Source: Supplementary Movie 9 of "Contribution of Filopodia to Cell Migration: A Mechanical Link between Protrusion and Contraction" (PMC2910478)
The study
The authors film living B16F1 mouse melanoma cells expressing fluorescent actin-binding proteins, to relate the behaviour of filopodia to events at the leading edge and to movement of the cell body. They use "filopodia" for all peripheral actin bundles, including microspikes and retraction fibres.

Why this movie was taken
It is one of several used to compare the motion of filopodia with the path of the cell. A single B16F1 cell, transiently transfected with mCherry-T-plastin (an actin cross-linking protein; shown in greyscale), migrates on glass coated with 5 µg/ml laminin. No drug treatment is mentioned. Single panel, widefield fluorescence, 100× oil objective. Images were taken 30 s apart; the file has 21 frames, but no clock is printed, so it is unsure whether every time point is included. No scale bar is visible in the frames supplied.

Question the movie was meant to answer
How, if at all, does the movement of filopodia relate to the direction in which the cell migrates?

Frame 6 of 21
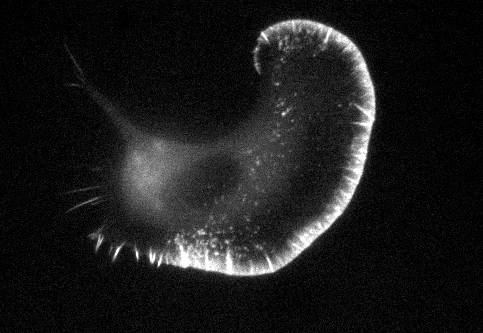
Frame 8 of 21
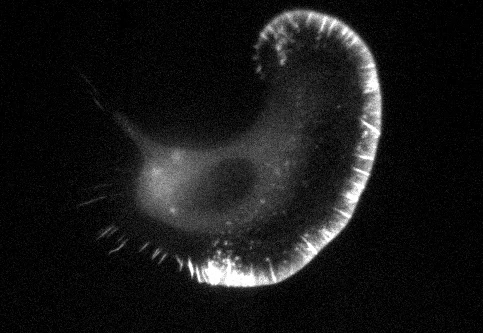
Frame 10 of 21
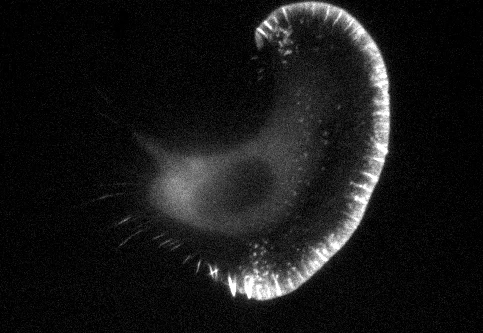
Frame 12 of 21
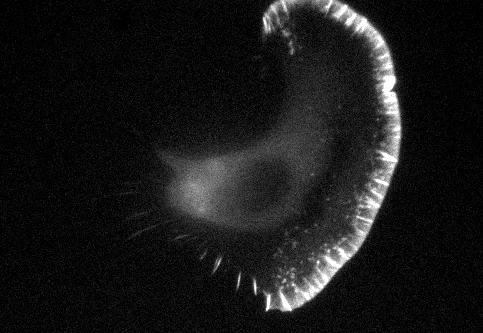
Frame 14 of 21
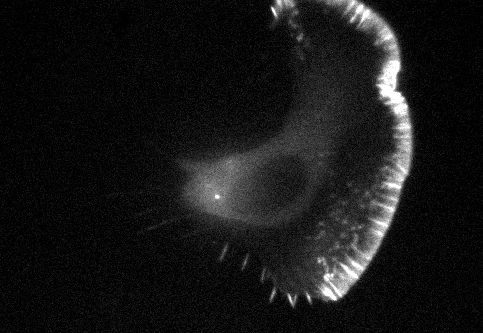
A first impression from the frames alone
A small membrane corner travels along the edge at near-constant pace while the bundles at its tip merge, fade and are replaced. Seen: the kink slides toward the flank by a similar step in most frames from 5 to 18, through several V-closures with neighbouring bundles. In frames 13-14 the bundle at the kink fades yet the corner continues, and a bright bundle is there again by frames 15-17. Its course does not visibly change as the body turns. Inference: the persistent object may be the kink, a travelling boundary between two edge segments, that successively gathers bundles, rather than one bundle moving. Known: a tilted bundle growing at its tip in a retrograde-flowing meshwork can slide sideways without being transported; that alone would predict changes in pace when the tilt changes on merging.

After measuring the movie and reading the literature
Edge corner follows a sliding actin bundle
In one crawling melanoma cell, a small corner on the front edge slides sideways together with one tilted actin bundle, but its pace varies and it flattens for three frames while the bundle carries on, so the corner is not the lasting object.

What cannot be tested comes first: at 30 s per frame nobody can say whether the same filaments survive each merger, retrograde flow was not measured, and there is no membrane or tip marker. Everything below concerns one bundle in one cell.

The corner is real. In frames 5-14 the edge bends about 13-28 deg at the bundle's tip, against medians of 3-10 deg elsewhere, at three thresholds. It moves toward the lower flank through at least three V-shaped closures with neighbours.

The first reader suggested that the corner is what lasts and that it gathers bundles. It does not last. In 3 of 3 frames 15-17 the bend is ordinary (at most 11 deg), even when the search is re-centred on the tip and widened to 14 pixels. In frames 16 and 17 the tilted bundle ranks above every other position on the front. Nor is the bundle missing when it dims: at frame 14 a weak tilted line still ends at the corner, in the top 10% of positions. The paper notes that T-plastin can be absent from the tips of lateral filopodia, so dimming need not mean loss. The pace is not steady either: 13 steps range 3.3-fold.

Some results go against a neat account. The tilted-line test does not single out the bundle in frames 11, 12 and 15. A link between speed and tilt is only suggestive: rho 0.55, p=0.035 for all 15 steps, but 0.53, p=0.061 for the claimed span, with autocorrelated steps, and none for tilt at the start of a step. Corner sharpness does not follow tilt: sharpest at frame 13 with tilt 10 deg, absent at 15-17 with 28-40 deg. In a size-matched test, frame 14's corner is matched by 11-21% of windows.

The best reading is still ordinary. Tilted bundles that grow at their tips slide sideways, fuse and change pace, as measured in fibroblasts (PMC7296148) and modelled as merging microspikes (PMC8553091). A relay between neighbouring bundles remains possible. The source paper follows this very bundle in Figure 8 as one lateral filopodium, cites frequent collision and fusion, and plots varying lateral speeds in another cell (Figure 3). It does not mention the corner.

Elsewhere, one T-plastin cell shows a weak link of convex edge and brightness (mean rho 0.18, 24 of 25 frames); this cell's other bundles show none. What is left as new is a small descriptive detail, seen once: corner and bundle are not strictly coupled.

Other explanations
1. Kink as the persistent object gathering bundles: about 5%. For: corner sharp at 13-14 while the bundle dims at 14. Against: gone in 3 of 3 frames 15-17 at any search width, a bundle still at the corner in 14, pace not constant.
2. Relay: neighbours take over at each V-closure. About 15%. For: at least 3 closures; bundle test fails in 11, 12 and 15; filaments not followed. Against: a tilted arm recurs on the same upper side (by eye). Not separable from the best explanation at 30 s.
3. T-plastin reporter effect for the dimming: the source paper says T-plastin can be missing from tips of lateral filopodia, so dim T-plastin at 14 need not mean fewer filaments. Plausible, untested; no actin channel here.
4. Threshold, bloom or focus artefact for the corner: under 2% for 5-14 (three thresholds agree).

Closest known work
PMC7296148 (opened), nearest: stationary disk-shaped fibroblasts; lateral speed = retrograde flow x tan(tilt); tips meet, zip and merge, 'mobile fusions' go on in one direction, fused bundles thin and buckle, and speed changes with angle. Same: drift, fusion, fading, changing pace. Left over: a membrane corner at the tip in a migrating cell, present in 10 of 14 frames of one bundle; descriptive only.
PMC8553091 (passages opened): simulated microspikes merge into inverted Ys at a fixed edge; no moving corner.
PMC2910478 (source, opened): tracks this bundle.
PMC5651867, PMC7239657, PMC5206285, PMC9033267: search abstracts only. Oldenbourg 2000 known only through its citation in PMC7296148, not opened.

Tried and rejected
Tilt search over -40 to 70 deg locked onto the edge or a neighbour in some frames; repeated with 0-48 deg. Tip brightness by 95th percentile saturated, uninformative. Step vs normal motion x tan(tilt) (rho 0.70, p=0.004) not relied on: shared displacement error. My first draft said a bundle ends at the tip in essentially every in-focus frame; the tilted-line test does not support that in 11, 12 and 15, so it is narrowed. Curvature-brightness coupling found nothing for other bundles here; the same kind of measure was weakly positive in other4. Literature query for travelling kinks showed no bundle-independent kink.

